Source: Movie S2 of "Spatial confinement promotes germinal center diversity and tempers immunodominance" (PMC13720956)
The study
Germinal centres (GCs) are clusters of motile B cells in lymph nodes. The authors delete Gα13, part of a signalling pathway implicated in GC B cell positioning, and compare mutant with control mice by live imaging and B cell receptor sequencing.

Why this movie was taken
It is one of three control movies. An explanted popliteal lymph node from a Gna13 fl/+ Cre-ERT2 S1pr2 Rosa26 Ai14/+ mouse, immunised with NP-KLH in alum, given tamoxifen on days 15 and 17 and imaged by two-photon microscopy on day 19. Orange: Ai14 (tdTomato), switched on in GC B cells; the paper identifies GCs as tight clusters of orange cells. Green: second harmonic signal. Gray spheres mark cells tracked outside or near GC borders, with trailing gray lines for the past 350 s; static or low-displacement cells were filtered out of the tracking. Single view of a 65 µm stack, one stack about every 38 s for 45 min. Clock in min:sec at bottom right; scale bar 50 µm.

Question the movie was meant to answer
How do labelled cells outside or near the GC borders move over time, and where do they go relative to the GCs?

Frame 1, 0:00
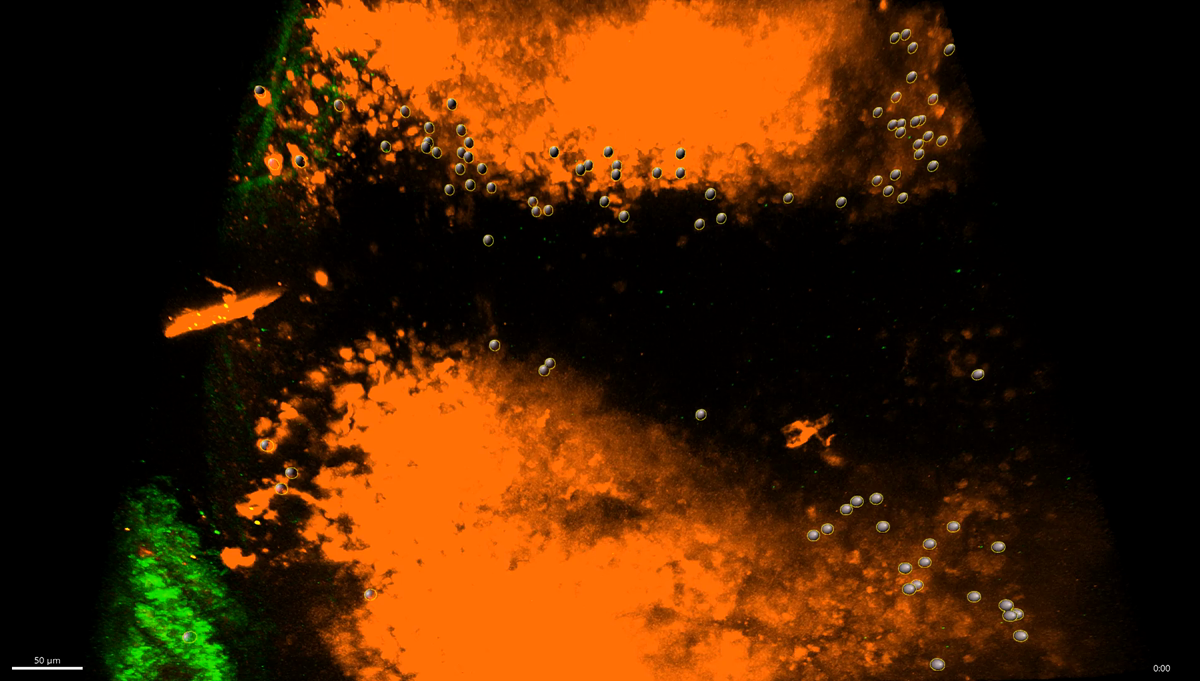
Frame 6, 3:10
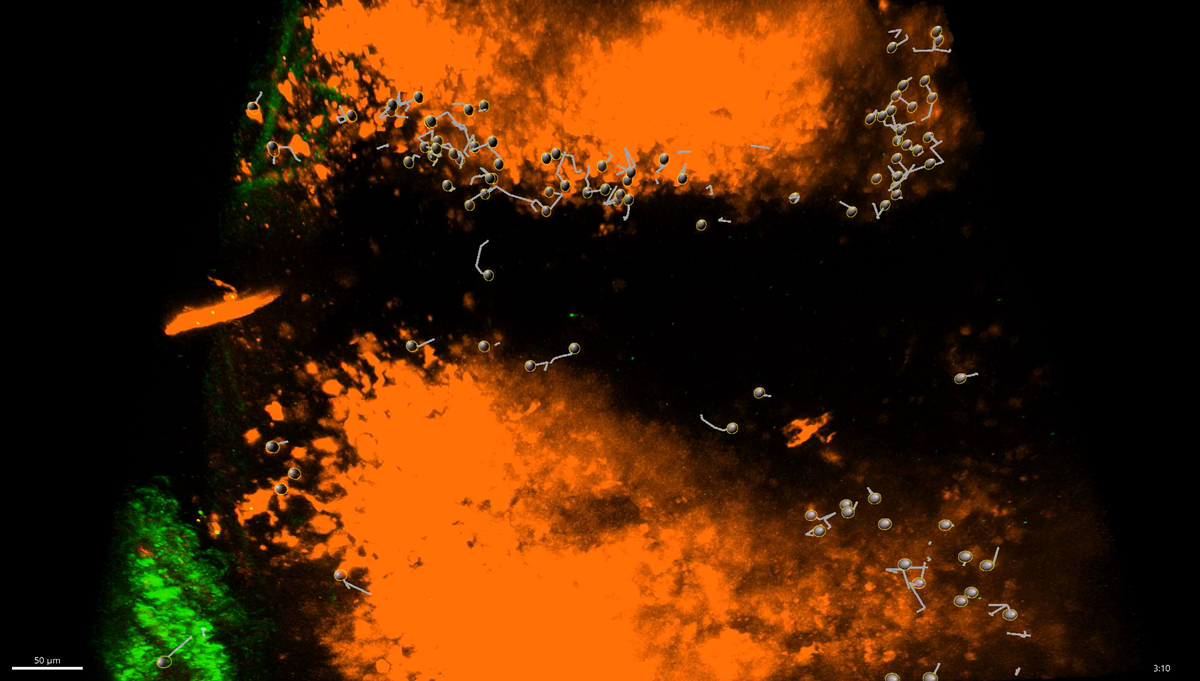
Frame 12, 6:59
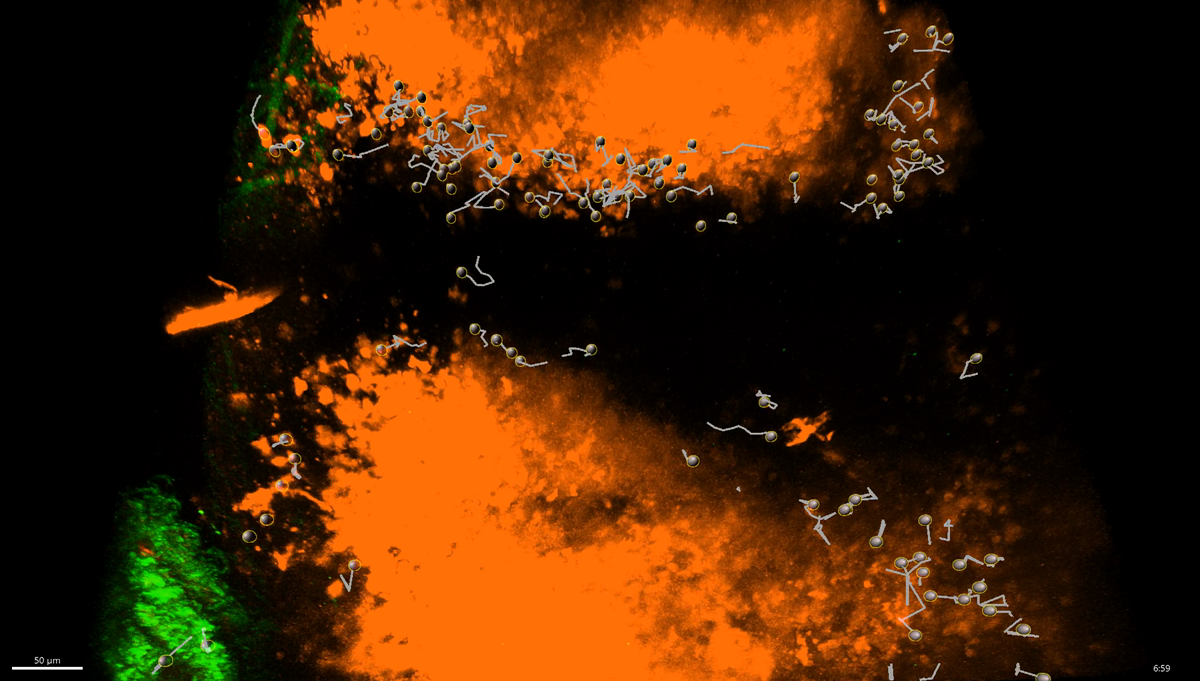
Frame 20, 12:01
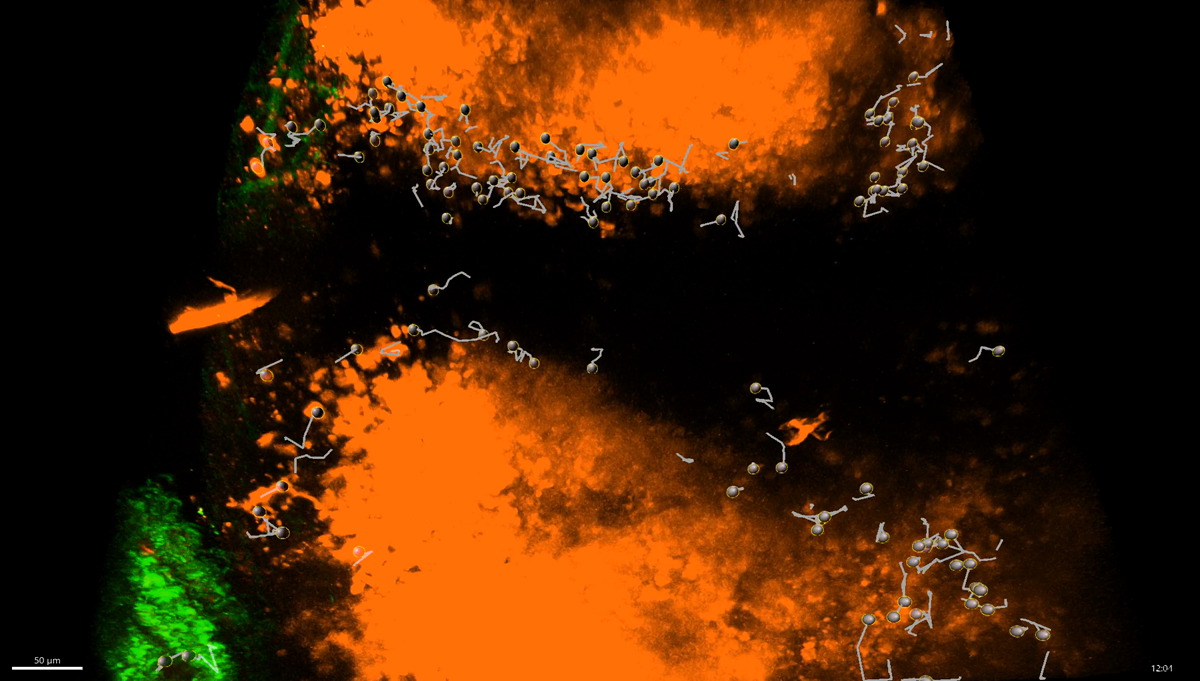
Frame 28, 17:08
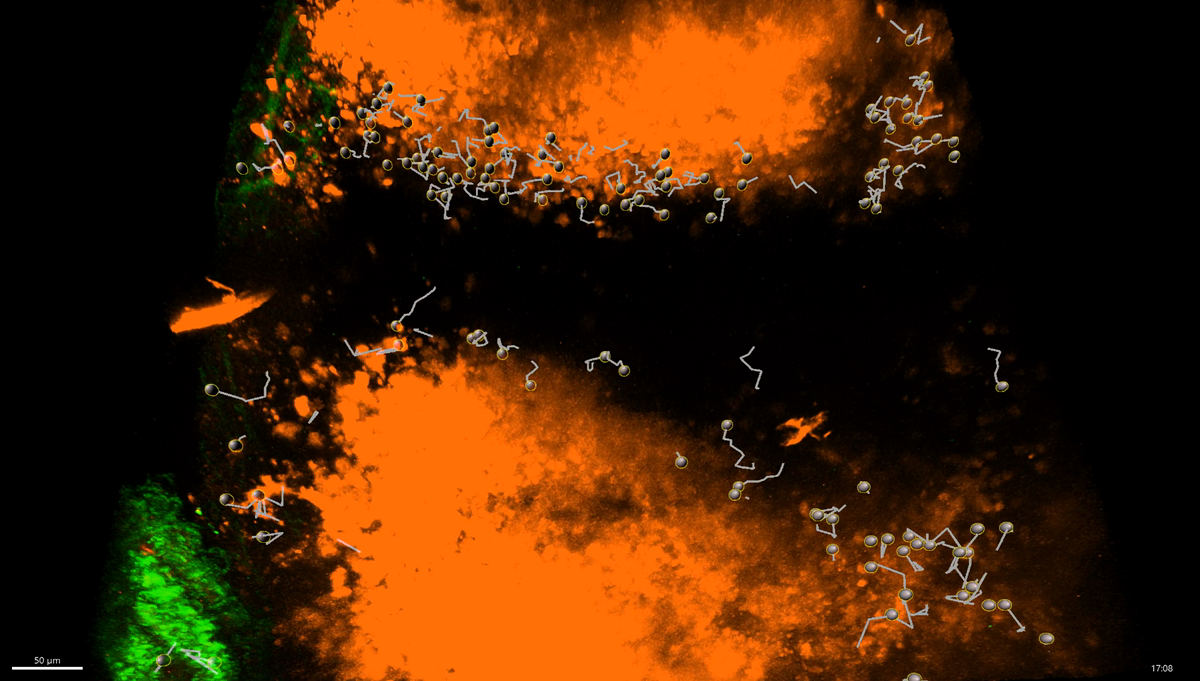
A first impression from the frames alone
A control cell that starts nearer the first GC crosses most of the gap and reaches the second GC's fringe. Seen: at 0:00 this cell is about a third of the way across the gap, nearer the first GC's rim than the second's. It advances, turns sideways, stalls, then moves in bursts and is at the second GC's fringe by about 16:30, a net displacement of very roughly 80-90 µm. The notes correctly say no full crossing was seen, but they do not stress that the start point favours the first GC. Inference: this is the best candidate for GC-to-GC transfer in a control that should keep one Gna13 allele. Such transfer could let a clone seed a neighbouring GC even with confinement available. The cell could equally be a second-GC cell returning, a memory-type cell, or a random walker.

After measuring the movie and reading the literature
One control-mouse track drifts towards a second germinal centre
In a control lymph node one tracked marker moves about 87 µm to the edge of a second germinal centre, but it was already outside the first at the start, no cell is visible under it early on, and among 31 tracks counted in the gap slightly more moved away from that centre than towards it.

What is missing comes first. To call this a transfer between germinal centres one needs the cell's depth, where it came from, and its entry into the second centre. None is recorded, and none can be measured from a flat projection.

What is seen is one track. Germinal centre B cells are normally held in their own cluster by Gα13 signalling, so a control cell passing between clusters would be a leak. A marker in the gap at 0:00 moves to the lower cluster's fringe by about 16:30: 87 µm net, 8.4 µm/min. It starts 21-39 µm from the upper rim and 61-85 µm from the lower, so the first reader was right about the start. Stalls and bursts late in the track are borne out step by step. But it starts outside the upper cluster and ends at the fringe.

Its neighbours do not favour that direction. Of 31 gap tracks, 7-8 ended nearer the lower cluster and 12 farther from it; none of 181 linked tracks touched both rims, although my linker breaks long tracks. The movie's other equally long track moved away from the lower cluster. Against my reading, the move is unusually long for a control: over 26 frames, 0 of 21 tracks in S3 and 1 of 23 linked tracks in S2 match it, as do 2 of 26 in mutant S4. One whole S3 track reaches 80 µm. A track chosen for its length will look exceptional.

Its identity is also uncertain. No body is visible around the marker in the 8 frames measured from 1 to 9, nor at its expected place in frame 3, though a faint neighbour shows well. A bright body appears around frames 21-22 as step speed rises from 4 to 11-13 µm/min. That fits two objects joined, but also a dim or deep cell becoming visible; similar steps occur earlier, and low-signal tracks exist in S3 (10 of 144). This cause is untested.

The paper already reports the class: few control cells between clusters, moving randomly, none exchanging, plotted in Fig. 1, whose image I could not open. Its movie legends add nothing about this track. Indirect evidence for sharing between clusters already exists. What remains new is one described approach, not a finding. I read it as a wanderer of unknown origin.

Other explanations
(a) Track joining near frames 20-22, overlapping the best explanation: about 35%. For: no visible body in 8 of 8 measured frames from 1 to 9; detection missing in frame 3; ring signal rises 16, 35, 96 over frames 20-22 just as step speed rises 4, 11, 13 µm/min; a bright speck nears the sphere in frames 15-20. Against: the line is continuous, similar steps of about 11 occur earlier in the track, and low-signal tracks exist in S3 (10 of 144). Raw data could decide.
(b) A second-GC cell on an arc back: about 20%. For: the paper reports such arcs in controls. Against: it starts nearer the first GC.
(c) A first-GC emigrant reaching the second GC: about 10%. For: start and end positions. Against: exit and entry unseen, depth unknown, no population bias that way.
(d) Memory or plasma cell: under 10%, untestable here; the paper says few labelled cells have that phenotype.
(e) Drift or repeated frames: not supported. Every frame differs from the last and gap tracks go both ways.

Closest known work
Nearest: PMC13720956 (source; passages read). Same movies and cell class, random control wanderers, no control exchange. What is left as new: only the description of one partial approach, with no biological claim.
PMC6070335 (passages read): mouse GC imaging; similar colour shifts in neighbouring GCs suggest memory-cell transfer. Indirect, no tracked crossing.
PMC10462906 (passages read): 10.8% (396/3,650) of functional clones in at least two GCs of one human node, read as recirculation. Sequencing only.
PMC9072412 (passages read): imaging of GC-derived B cells going to the subcapsular sinus and back towards the GC. Different route.
PMC11362015 (abstract only): Gα13 confines B cells to the GC; background.

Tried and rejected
Automatic linking broke this track at frame 16, so later positions are by eye; for the same reason 0 of 181 tracks touching both rims cannot show that crossings are absent, and it was not checked on the yellow crossing tracks of S4, which my gray-sphere detector is not built to find. S1 detection failed. The visibility script crashed once and was rerun. Figure access failed. My first view that speed does not change near the suspected join was wrong and is corrected, as is my dismissal of the stalls. The faint body near (468,300) is not the tracked cell: it stays put in frames 4-9 while the sphere moves past, and the two are separate through frame 20.

